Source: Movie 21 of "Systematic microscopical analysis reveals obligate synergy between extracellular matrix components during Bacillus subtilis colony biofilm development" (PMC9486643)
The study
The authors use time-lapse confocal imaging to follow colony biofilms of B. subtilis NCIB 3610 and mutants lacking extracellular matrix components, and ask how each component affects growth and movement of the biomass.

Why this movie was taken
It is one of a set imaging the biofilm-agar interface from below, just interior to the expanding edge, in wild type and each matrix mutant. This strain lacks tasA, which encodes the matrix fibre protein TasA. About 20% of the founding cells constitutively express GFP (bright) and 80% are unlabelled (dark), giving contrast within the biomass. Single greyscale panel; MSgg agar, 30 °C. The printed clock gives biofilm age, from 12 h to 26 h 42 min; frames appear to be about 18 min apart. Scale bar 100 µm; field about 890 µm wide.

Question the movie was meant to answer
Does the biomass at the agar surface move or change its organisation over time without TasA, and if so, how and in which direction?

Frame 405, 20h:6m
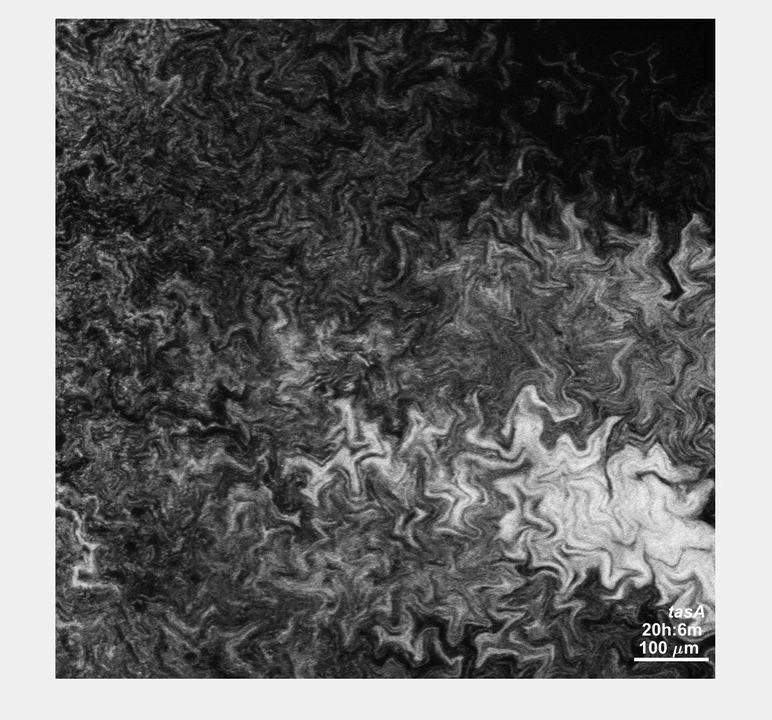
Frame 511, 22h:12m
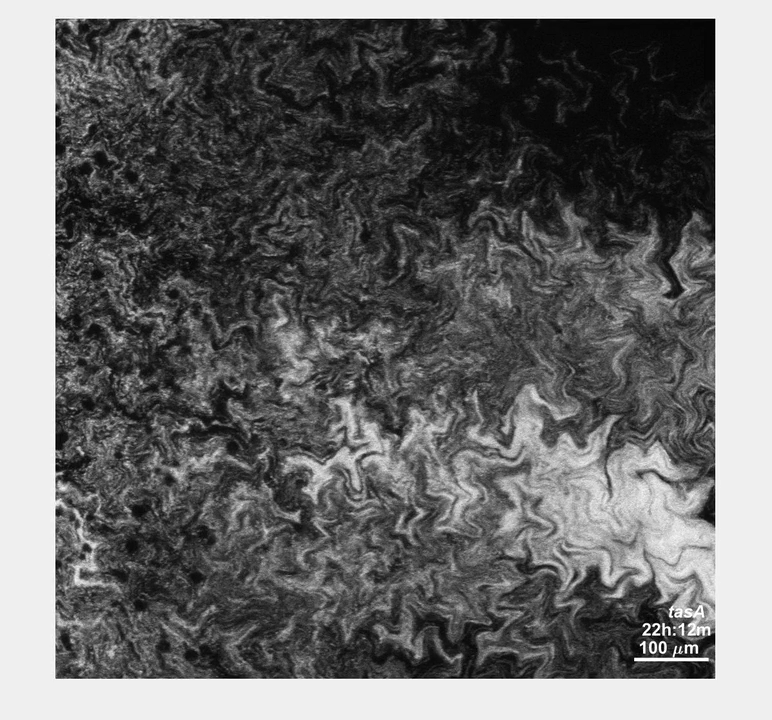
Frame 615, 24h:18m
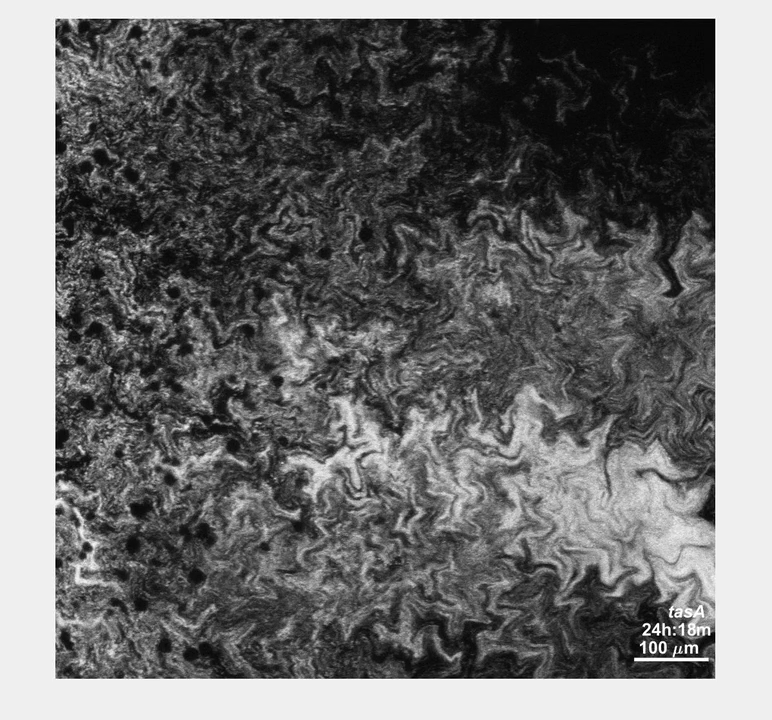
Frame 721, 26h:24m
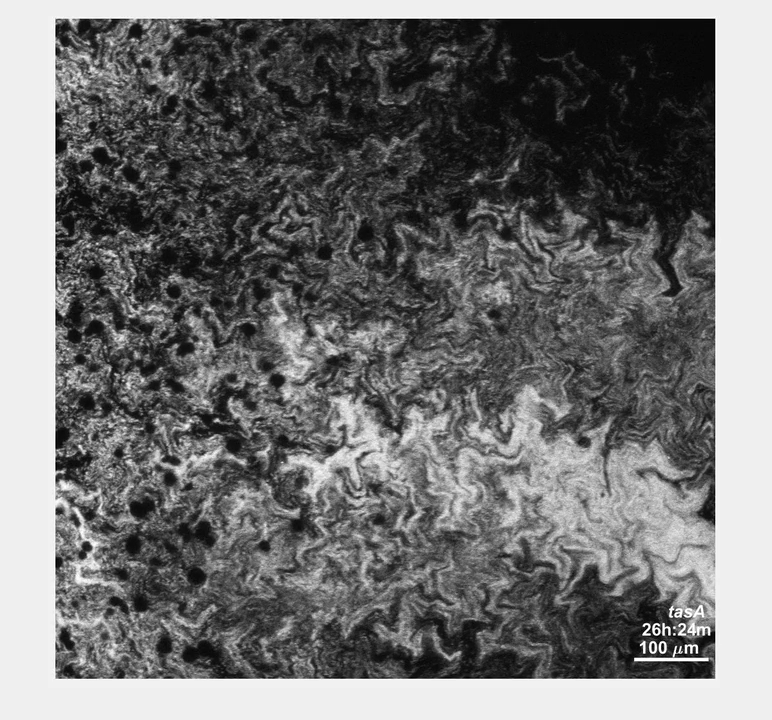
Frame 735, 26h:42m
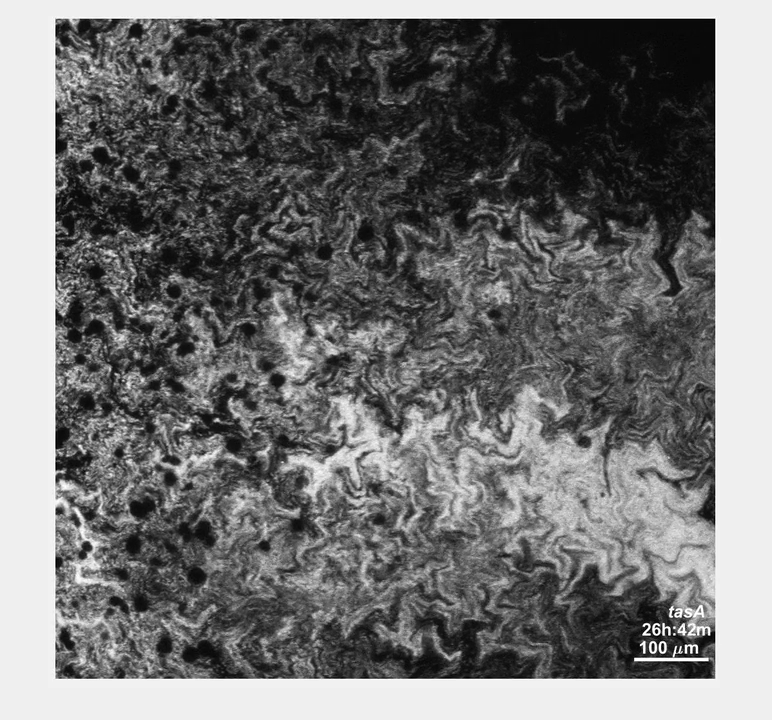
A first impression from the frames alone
Gaps in the labelled bundle open at fold hinges and a slit tip, not at random sites. Seen: the clearest gap at the bundle starts as darkening in the notch where two labelled arches meet (from about 24 h) and rounds up in place by about 26 h. A much smaller dark spot appears at the inner end of the long slit from about 25.5 h. Both sites were set by the folding that finished about 8 h earlier. Known: in other layers of aligned bacteria, such as Myxococcus, points where alignment breaks down are preferred sites of hole or layer formation. Inference: early buckling may write a map of weak or stressed points where the jammed layer later detaches, fills with fluid or loses cells. That would link the two phases of the movie, which the notes treat as separate. Only two sites are clear, so chance is not excluded.

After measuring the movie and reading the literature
Round gaps not clearly tied to early folds
About a hundred round dark gaps open late under this mutant biofilm, and although one clearly sits in an old fold, the gaps as a group were not measurably closer to earlier folds or alignment faults than nearby random spots.

The test that the idea needs came out against it: in none of three strains were gaps, taken together, measurably closer to earlier alignment defects than nearby random points. Tests of what a gap is, and of agar-side wild type, bslA and epsH, were not possible here.

In this tasA colony, seen from the agar side, bundles of chains fold early. Later, round dark gaps appear in the layer. The first reader noticed two at a bright bundle, in a fold notch and at a slit tip, and proposed that early folding maps where the layer later fails.

Both spots are there. One of two is convincing: the notch gap lies 2.5 pixels from a fold hinge set by 18 h, where 8% of random points fall within 8 pixels. But that notch was already a bay half as bright as its surroundings, and it began darkening at about 21-22 h, not 24 h. The slit dot is weak, one of 59 similar marks in the crop.

The field offers 99 gaps new since 18 h. Each was traced back through drift. Distance to the nearest defect did not differ from local random points at 12, 15.9 or 18 h (z +0.7, -0.6, -1.3; n=96), and neither defect sign was enriched. Hinge distance gave P=0.06 at one scale and 0.77 at another; away from the left edge, tasA gaps lay on less bent strands (P=0.01). All-gap nulls also held in sipW and tapA (69 gaps). Planting 40% of points on defects was caught, 20% mostly not, so a weak bias could be missed.

Results in favour of the idea should be stated. Distances lean slightly short, and in the outer field ten tasA and eleven sipW gaps are nearer to defects at the fine scale (P=0.04 each), among many comparisons and weaker at the coarse scale.

Seen: 90 of 96 timed tasA gaps are in the left half, though the detector skips the darkest part of the right half. Onset comes later rightward in sipW (p=7e-6) but not significantly in tasA (p=0.17). Age or distance from the edge as driver is my untested inference. Similar gaps occur in sipW, tapA and, by eye, tapAtasA.

The paper passages, Fig. 7 and supplement text I read do not describe these gaps; Figs 1-6 were not opened. Nearest earlier work ties defects in chaining B. subtilis to lift-off and sporulation. One named site stands; the general rule does not. Whether gaps are fluid, dead or lost cells is unknown.

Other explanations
1. Early folds template the gaps (first reader). For: notch site 2.5 px from a hinge and near a defect; outer gaps at x >= 300 px nearer to defects at the fine scale (tasA n=10, 7.5 vs 10.1 px; sipW n=11, 8.9 vs 12.0 px; P=0.04 each); sipW outer gaps nearer to hinges (3.9 vs 6.1 px, P=0.04); tasA all-gap hinge distance P=0.06. Against: all-gap nulls at 12, 15.9 and 18 h in tasA and sipW and at 16 h in tapA; coarse scale P=0.06 and 0.19 for defects, 0.65 and 0.33 for hinges; bend not raised in outer gaps (P=0.53, 0.88) and lower in tasA at x >= 200 px. Main rule 7%; weak bias 20%. 
2. Gaps open in already dark, unlabelled strands. For: darker than local random at 18 h (tasA 0.79 vs 0.95, z=-6.2; sipW 0.75 vs 0.96, z=-9.8) and mildly at 15.9 h (z=-2.8, -2.7). Against: late-opening halves z=-1.5 and -0.9 at 18 h, +0.3 and +0.8 at 15.9 h; no difference at 12 h. The detector may favour some contrasts. 10%; it does apply to the notch gap. 
3. Artefact (drift, focus, bleaching). Against: smooth drift of about 9 and 6 px, mean intensity rising 57 to 79, gaps round up in place by eye and recur in other movies. Bubbles or fluid between layer and agar are not excluded. 5% for pure artefact. 
4. Local cell death, loss, or ejection under gamma-PGA pressure. Compatible with rounding in place; no test here; not ranked.

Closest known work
Nearest: PMC6533293 (opened, passages): chaining B. subtilis folds and makes +/-1/2 defects, which focus stress and start 3D structures and sporulation sites. Same: organism, folding, defect idea. Differs: lift-off and sporulation, not gaps; here no all-gap link to defects. PMC11754464 (opened, passages): in Myxococcus -1/2 defects favour holes and +1/2 new layers; here neither sign is enriched. PMC13524836 (opened, passages): B. subtilis biofilms eject cells locally by gamma-PGA hydrogel pressure; a possible source of gaps, untested. PMC13343845 (opened, passages): cannibalism and dead cells in colonies; no round agar-side gaps in the passages returned. PMC13469578 (abstract only): defect stress and holes in MDCK monolayers. Left as new: only a null result on gaps against folds in three mutants, and a weak outer-field hint.

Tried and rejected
Laplacian spot detector and line-closing detector (a check gave no output): as many or nearly as many 'gaps' at 12 h as at the end, rejected. Ring-sector detector plus new-darkening test kept (neither completed tapAtasA). First defect test used 18 h positions on the 16 h image, so its 16 h rows are unused; its 18 h rows gave defect z=-1.3 and -1.7 against the looser null, -0.7 and -1.0 against the local null, and lower coherence (z=-3.2, local -1.8) that shrank to -1.2 in a check. Clean outward front in tasA rejected (p=0.17). A 'big slit' grey value in a check used wrong coordinates.

